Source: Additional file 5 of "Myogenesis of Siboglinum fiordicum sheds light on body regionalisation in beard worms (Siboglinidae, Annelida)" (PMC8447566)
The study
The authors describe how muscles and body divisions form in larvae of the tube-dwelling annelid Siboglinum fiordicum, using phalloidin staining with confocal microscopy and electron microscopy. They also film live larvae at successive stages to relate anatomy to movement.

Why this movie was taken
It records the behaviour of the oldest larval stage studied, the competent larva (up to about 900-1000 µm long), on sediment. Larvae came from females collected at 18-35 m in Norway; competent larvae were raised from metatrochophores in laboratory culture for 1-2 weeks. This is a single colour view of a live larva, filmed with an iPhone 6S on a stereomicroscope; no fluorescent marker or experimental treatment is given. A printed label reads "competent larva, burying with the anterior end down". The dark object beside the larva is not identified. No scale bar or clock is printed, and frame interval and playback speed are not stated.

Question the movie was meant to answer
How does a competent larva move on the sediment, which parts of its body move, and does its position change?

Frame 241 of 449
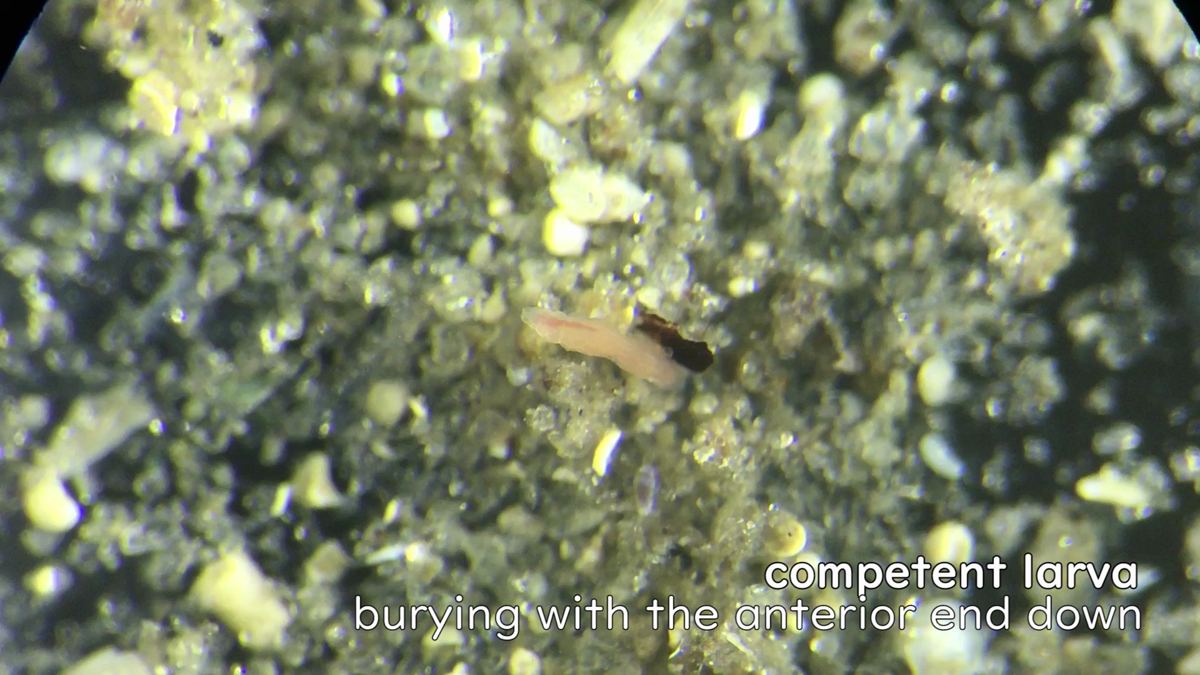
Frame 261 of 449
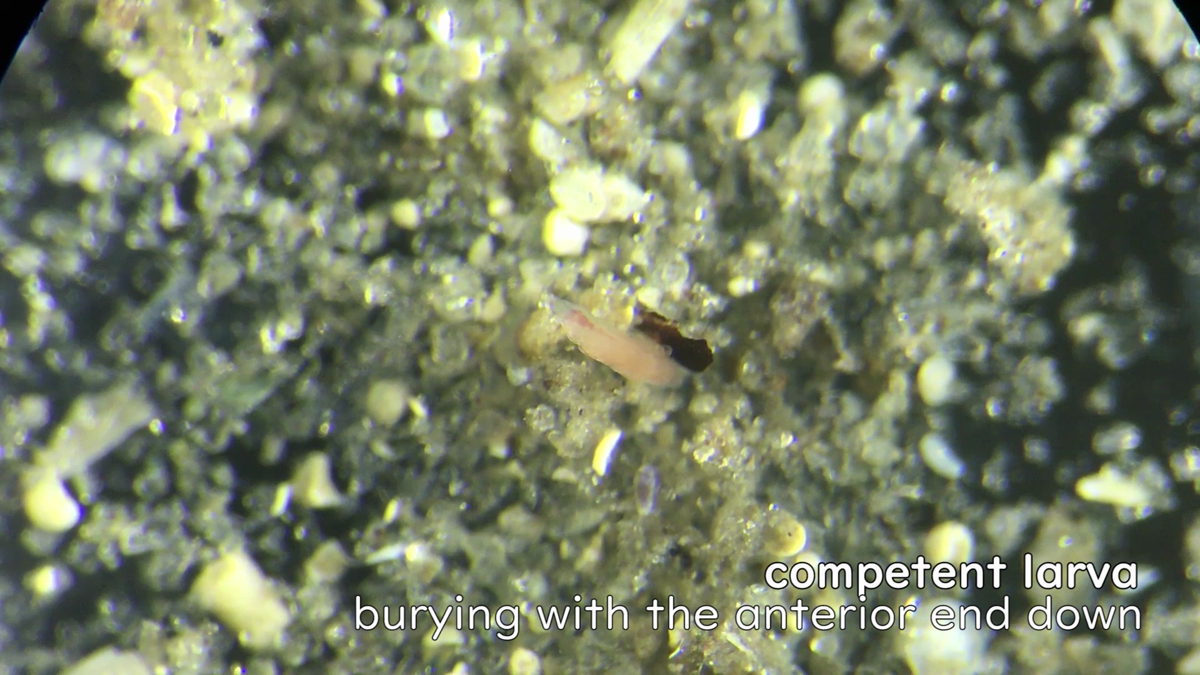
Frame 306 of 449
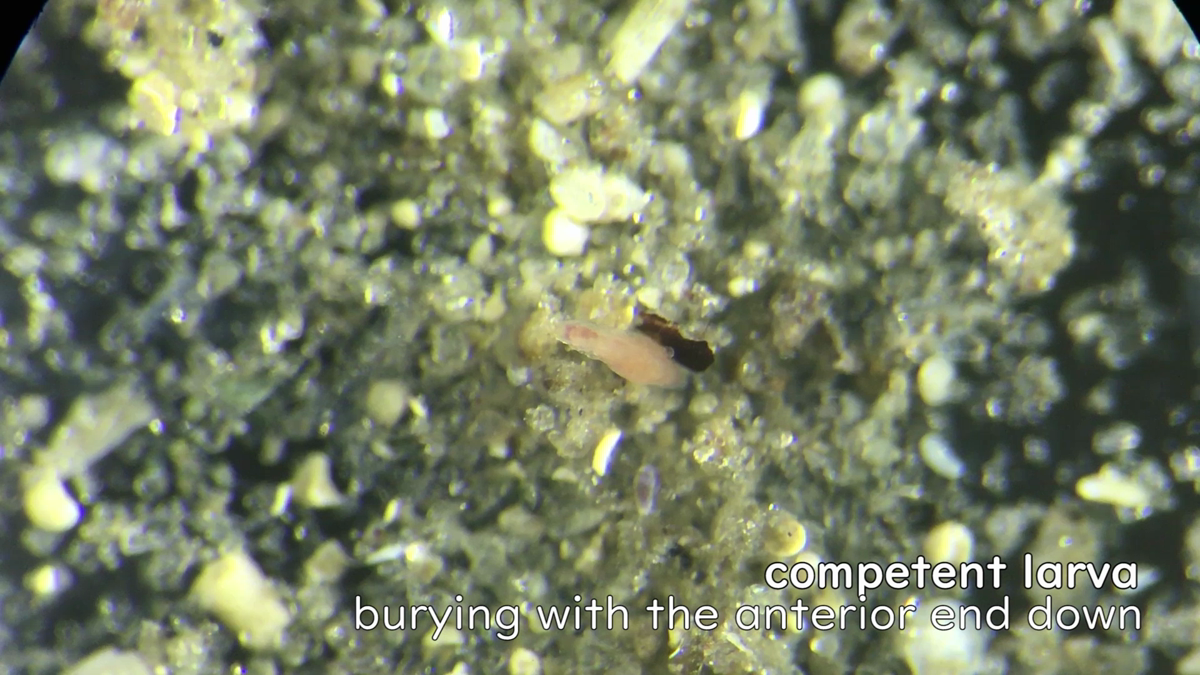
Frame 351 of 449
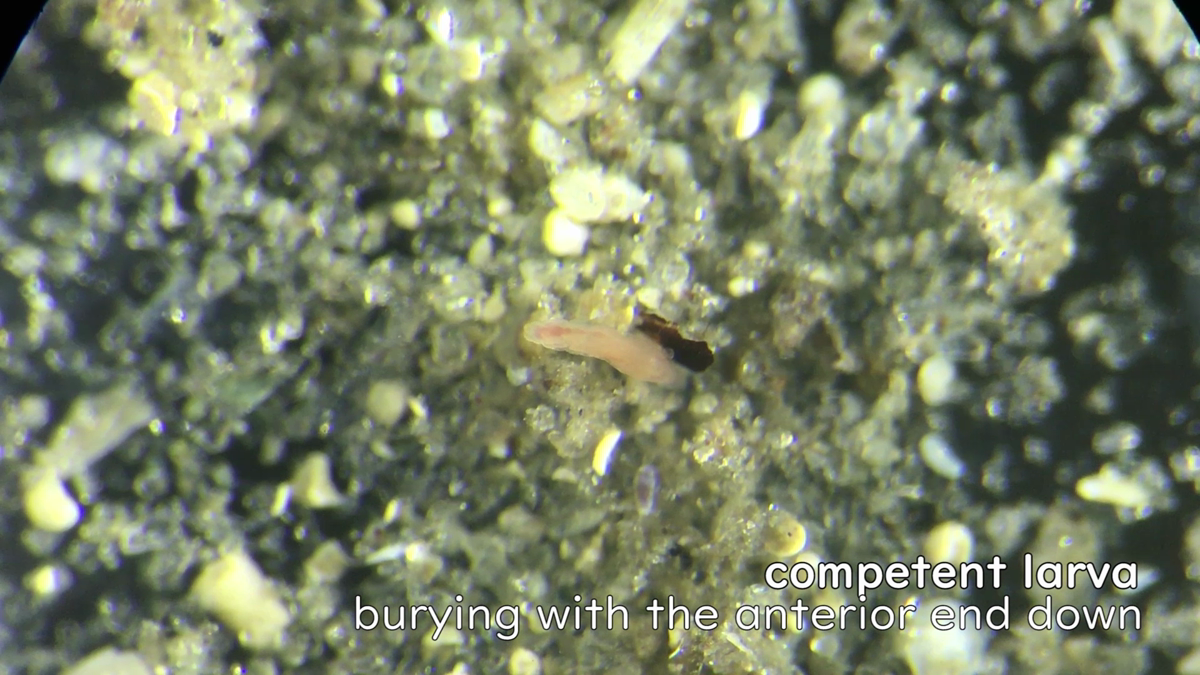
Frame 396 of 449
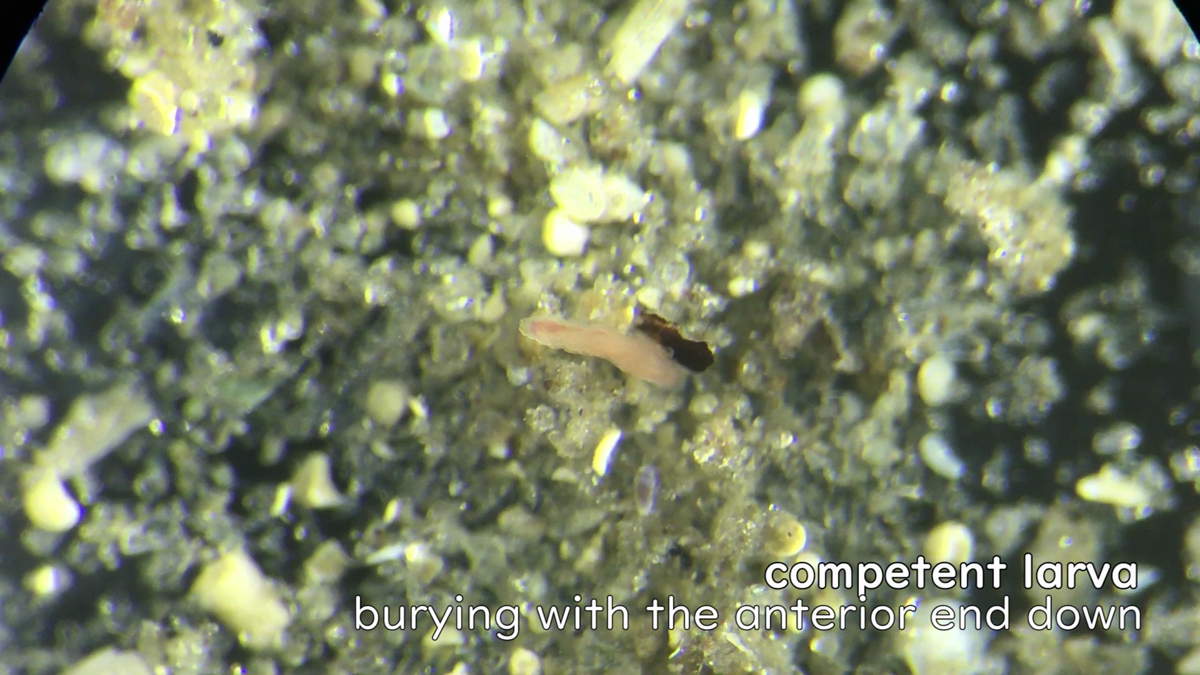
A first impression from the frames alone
The stroke is not retraced: the free end swings and aligns before it pulls, then re-extends along a different path. Seen: between about 234 and 254 the free end swings toward the dark object's side while the body is still long. The gentle bend straightens until the trunk lies nearly in line with the far end and roughly parallel to the dark object. Most of the shortening follows (254-285). The tip then comes back along the opposite side of that path (306-351) and only later drifts up to its old place (367-377), so it traces an open loop. Inference: one-sided longitudinal contraction probably straightens the body first, so that the later pull acts along the axis of the far end. A retraced in-and-out withdrawal would not look like this. A non-reciprocal stroke is the kind that could ratchet a body into sediment, although no net entry is seen here. A sweep to search the surface, or a slow roll, could draw the same loop.

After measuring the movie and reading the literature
Beard-worm larva's free end moves in a loop
In one measured movement, a beard-worm larva lying half in sediment swung its free end sideways, shortened, then stretched out again along a different path and ended where it began, with no sign that this drove it into the sediment.

What cannot be tested here comes first: there is no side view, the inserted end is hidden, and no muscle is imaged live. Cause and burrowing function are therefore open.

A competent Siboglinum larva lies with one end among grains and its reddish end free. The first reader said that the free end swings and aligns before it pulls, then extends along another path.

The loop is real in this cycle. The sediment is fixed to about 0.1 px, so drift cannot draw it. The tip leaves (516,319), passes about (548,294), is pulled back to about (561,318), returns through about (551,337) and (536,342), and ends within about 2 px of its start. The two paths differ by about 43 px, a quarter of the visible length. Mid-cycle positions are unblinded hand readings, because automatic outlines failed there; optical flow lost the tip and the red-spot track slides along the stripe.

The claimed order holds only in part. By frame 251 about 83% of the swing but 36% of the shortening is done, a lag of about 12 frames. The onsets cannot be separated, shortening is under way by 242-247, and the body passes through alignment near 247 and bends about 17 degrees the other way. It is a phase lag, not alignment followed by a pull.

By eye, 3 further cycles in 2 other competent larvae also open into a loop: two in Additional file 4, one in file 6. That is 4 of 4 cycles examined, 1 measured; other shortenings in file 4 were not assessed. Against a fixed programme, file 6 has no swing before withdrawal, loop direction differs between larvae, and the file 4 larva ends in a new direction. The late metatrochophore in file 3 bends without an evident cycle.

The simplest account is unequal use of longitudinal strands while the body shortens, then re-extension with a different bias. The separate strands are in the paper's anatomy and its text already says rotating and bending posterior ends help digging. Which strand acts is inference. Grain contact probably shapes the path; roll or a search sweep cannot be removed.

The ratchet idea is unsupported: no net entry in the one measured cycle. Bending plus contraction is known in other burrowers. What is left as new is the path and timing of one cycle, an ordinary detail of a behaviour the authors already name; an older account cited by them was not read.

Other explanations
1. Grain contact shapes the loop (about 18% as main cause; likely contributes). For: the tip overlies a yellow grain when extended and passes on different sides of bright grains near (545-555,300-320) going and returning. Against: loops among other grains in files 4 and 6.
2. Roll or out-of-plane tilt (about 14%). For: scalloped margin and red stripe change appearance between withdrawal and return; the paper mentions rotating and twisting; no side view. Against: the free end changes direction by about 37 deg in the image, which roll of a straight body cannot give; roll of a bent body can. Test needed, not possible here: side view.
3. Sensory search sweep (about 6%). The paper suggests 'search' side-to-side movements for swimming metatrochophores. Against: a single swing bound to a withdrawal. Not excluded.
4. Drift, splice or compression (under 2%). Fixed grains, only periodic keyframe peaks.
The burrowing ratchet is a claim about function, not a rival cause; support here about 5%.

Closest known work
Nearest: PMC8447566 (source, opened): same species and stage; bending, rotating posterior ends during burrowing are already reported. Left as new: the path and timing of one measured cycle.
PMC8285476 (opened): scarab larvae use straight extension-contraction in soft soil and flexing with rotation ('pivot burrowing') in hard soil. Same: bending and contraction in a burrower. Differs: insect, whole-body rotation, measured descent.
PMC9923007 (opened): review of soft burrowers; peristalsis, bending and anchoring in discrete cycles. Nothing on siboglinid larvae in the passages read.
PMC9613577 (opened): adult S. fiordicum in aquaria; no larval movement in the passages returned.
PMC9613708 (abstract only): larval fine structure.
Bakke, cited by the source as ref. 57 for burrowing, did not appear in the searches, was not read, and could already describe this.

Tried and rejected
Colour segmentation failed; contours covered only parts of the body. Background-difference outline was pinned by construction at frames 272-300 and jumped to grain edges at about 252-260 and 320-345; those frames were read by hand. Optical flow lost the tip; its length and angles are rejected. The red-spot tracker slides along the stripe. Automatic segmentation of file 4 locked on to a dark red grain, so files 4 and 6 are judged by eye. First crops missed the upper body. Not run: blinded second reading, side view, entry per cycle, tracking in other larvae.

